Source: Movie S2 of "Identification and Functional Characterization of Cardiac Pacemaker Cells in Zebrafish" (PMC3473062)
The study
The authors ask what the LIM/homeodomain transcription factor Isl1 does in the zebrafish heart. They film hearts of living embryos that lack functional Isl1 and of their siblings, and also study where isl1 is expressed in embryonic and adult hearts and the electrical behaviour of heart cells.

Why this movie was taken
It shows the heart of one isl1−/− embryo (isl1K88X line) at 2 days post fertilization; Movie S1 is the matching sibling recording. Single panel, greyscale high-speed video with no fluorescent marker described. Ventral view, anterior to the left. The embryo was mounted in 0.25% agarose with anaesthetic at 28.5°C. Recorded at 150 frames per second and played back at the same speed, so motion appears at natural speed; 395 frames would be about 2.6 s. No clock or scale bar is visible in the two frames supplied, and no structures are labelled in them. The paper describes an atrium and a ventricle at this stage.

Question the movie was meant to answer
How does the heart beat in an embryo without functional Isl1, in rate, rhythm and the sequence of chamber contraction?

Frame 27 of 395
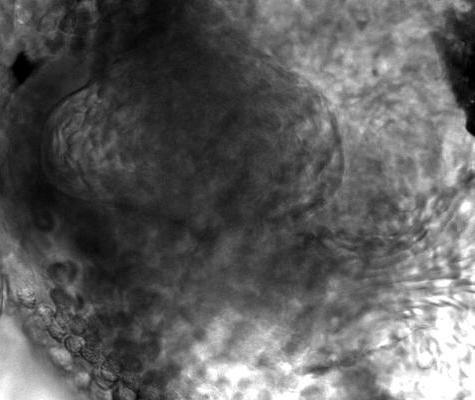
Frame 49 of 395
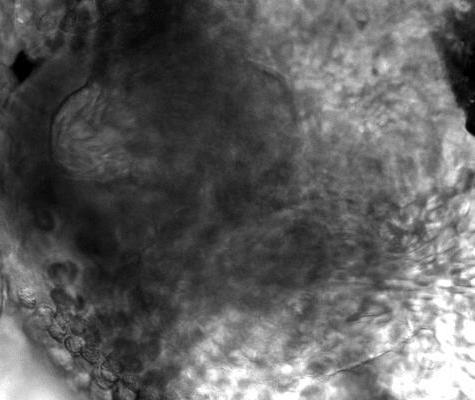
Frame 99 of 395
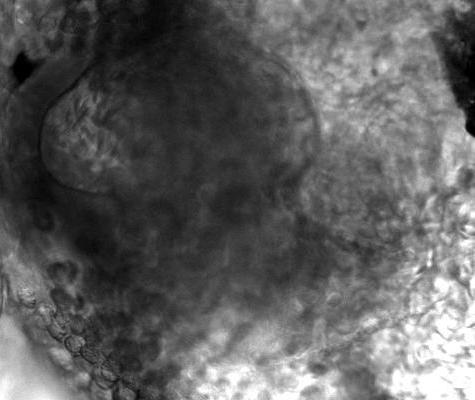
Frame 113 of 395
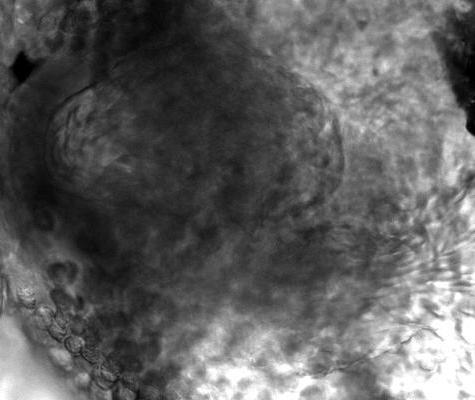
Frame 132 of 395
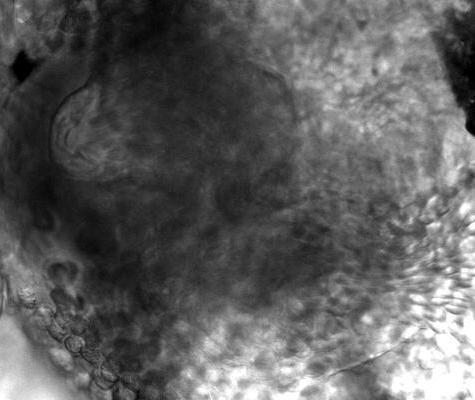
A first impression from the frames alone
Ventricular squeeze lasts about 0.27 s, nearly a whole sibling cycle, and is unchanged after the pause. From first blood movement to smallest size takes about 40-42 frames in each complete beat (24-64, 106-146, 192-234, 299-340). The sibling's whole cycle is 0.31-0.33 s, so this squeeze would leave it almost no filling time. The mutant ventricle therefore either contracts longer because the rate is slow, which is ordinary rate adaptation, or has prolonged repolarisation or relaxation. Restitution normally lengthens the action potential after a longer rest, yet the squeeze after the long diastole is no longer than the others, so the relation looks flat over this range. Ventricular effects of Isl1 loss would be unexpected if the defect lies only in the pacemaker; the cause is inferred.

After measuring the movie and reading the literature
Slow isl1-mutant heart squeezes its ventricle for longer
In the one mutant fish filmed, every complete ventricular squeeze (4 of 4) lasted longer than every squeeze of the one normal sibling (8 of 8), about 1.4-fold on average, and the single squeeze after a long pause was hardly different; a slow heart rate is the simplest explanation, but it was not tested.

The test that would decide the cause, pacing mutants and siblings at the same rate, cannot be done with these movies. What can be done is to time the squeeze in both.

In this isl1 mutant the ventricular wall takes 35-37 frames, about 240 ms, to go from widest to narrowest in 4 of 4 complete beats. The sibling's takes 25-26 frames, about 171 ms, in 8 of 8. The ranges do not overlap on any of five wall rows in each fish, and a time-stretched sibling returns the imposed change. The reader's 40-42 frames used an earlier start; a comparable landmark gives 43-44 against 28-30. This is one fish of each kind.

Optical flow agrees in direction but less firmly. The whole-ventricle ratio is 1.39 for the 10-90% time and 1.27 for width at 25% of peak, but at 50% it is 1.17 with a range that includes no difference, and one small box reversed. In the atrium the same measures give 0.84-1.27. The atrium is thus not consistently slowed, yet the ranges overlap, so I do not claim that the effect is confined to the ventricle.

The title is more dramatic than the biology. Squeeze should be compared with squeeze: 1.4-fold. As a share of the cycle the mutant contracts for less time, 34-43% against 52-55%. Its cycle is about 1.8 times longer, and square-root scaling alone predicts 1.34. Longer systole in a slowed zebrafish heart is known: 120 to 260 ms in one caffeine-treated larva. The 10-90% time is stretched 1.58-fold, somewhat more than that scaling predicts.

One squeeze follows a long pause. It lasts 37 frames against 35-36, the same within one or two frames. Instant adaptation would predict about 41. A flat response after an already long rest is ordinary, and adaptation to rate usually takes many beats (established knowledge). One event cannot separate that from abnormal repolarisation, and wall motion is not voltage.

The source paper prints the kymographs but plots only period and calls contraction rapid in both genotypes. Its Fig. 2 shows Isl1-positive heart muscle only at the inflow at 2 dpf, which speaks against a direct ventricular role. I found no published systolic duration for isl1 mutants (searches 14-16, 20, 21, 25-27, 31, 32). Rate adaptation is my choice at about 70%, an intrinsic ventricular defect about 10%. Equal durations at matched rates would refute the latter.

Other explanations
1. Intrinsic ventricular slowing from Isl1 loss (repolarisation, calcium removal or myofilaments). About 10%. For: ventricular lengthening is more consistent than atrial; 10-90% time exceeds square-root scaling. Against: no Isl1-positive ventricular muscle at 2 dpf; atrial and ventricular ratios overlap at 50% width. Missing test: matched-rate pacing.

2. Load or geometry (longer filling, larger stroke, outflow). About 10%. For: wall excursion 66-85 px vs about 61 px. Against: no scale bar and different views; the post-pause beat moves at most a few per cent further without clearly longer shortening.

3. View difference and heart swing. About 7%. For: flow width at 50% includes no difference, and box3 reverses it. Against: five mutant and five sibling wall rows, motion landmarks and the other flow measures agree.

4. Temperature or frame-rate mismatch. Under 3%. Against: both stated as 28.5°C and 150 fps; the sibling period matches Fig. 1C; atrial 10-90% time is not lengthened (0.84-1.07). The atrial 50% width (1.02-1.27) weakens this last point.

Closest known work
Nearest: PMC8771564 (opened). Same: slowed zebrafish heart with systole lengthened, 120 to 260 ms in one larva. Differs: caffeine, older larvae, altered calcium. What is left as new is only the number for one isl1 mutant against one sibling, plus one post-pause beat.

PMC4335124 (opened): schneckentempo, bradycardic mutant with normal fractional shortening; pacing raises its rate. No systolic duration in the passages read.

PMC2291041 (opened): wall velocity and heart rate both lower at 22°C than 28°C; temperature, not rate alone.

PMC3620317 (opened): larval ECG with rate-corrected QT; RR and QT fall together on warming, so temperature-confounded.

PMC3597335 (opened): isl1 morphants with severe bradycardia and pauses; no systolic timing in the passages read.

PMC4161048, PMC9281569 (opened): nothing decisive in the passages read. PMC7914448 (opened): Isl1 needed at the venous pole in zebrafish.

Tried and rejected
A clean claim that the atrium is spared: withdrawn. Like-for-like flow ratios are 0.84-1.27 for the atrium and 1.17-1.64 for the ventricle, overlapping at 50% width.

Sibling wall tracking at y=150 and in the first attempt jumped to another edge; rows 156-165 were used. The mutant left-edge track was step-like. Flow box3 gave the opposite sign, and box2 was variable between beats. One mutant atrial box had a 50% width of only 6.2 frames and noisy timing. The Mann-Whitney p=0.006 compares beats, not fish, and is not used.

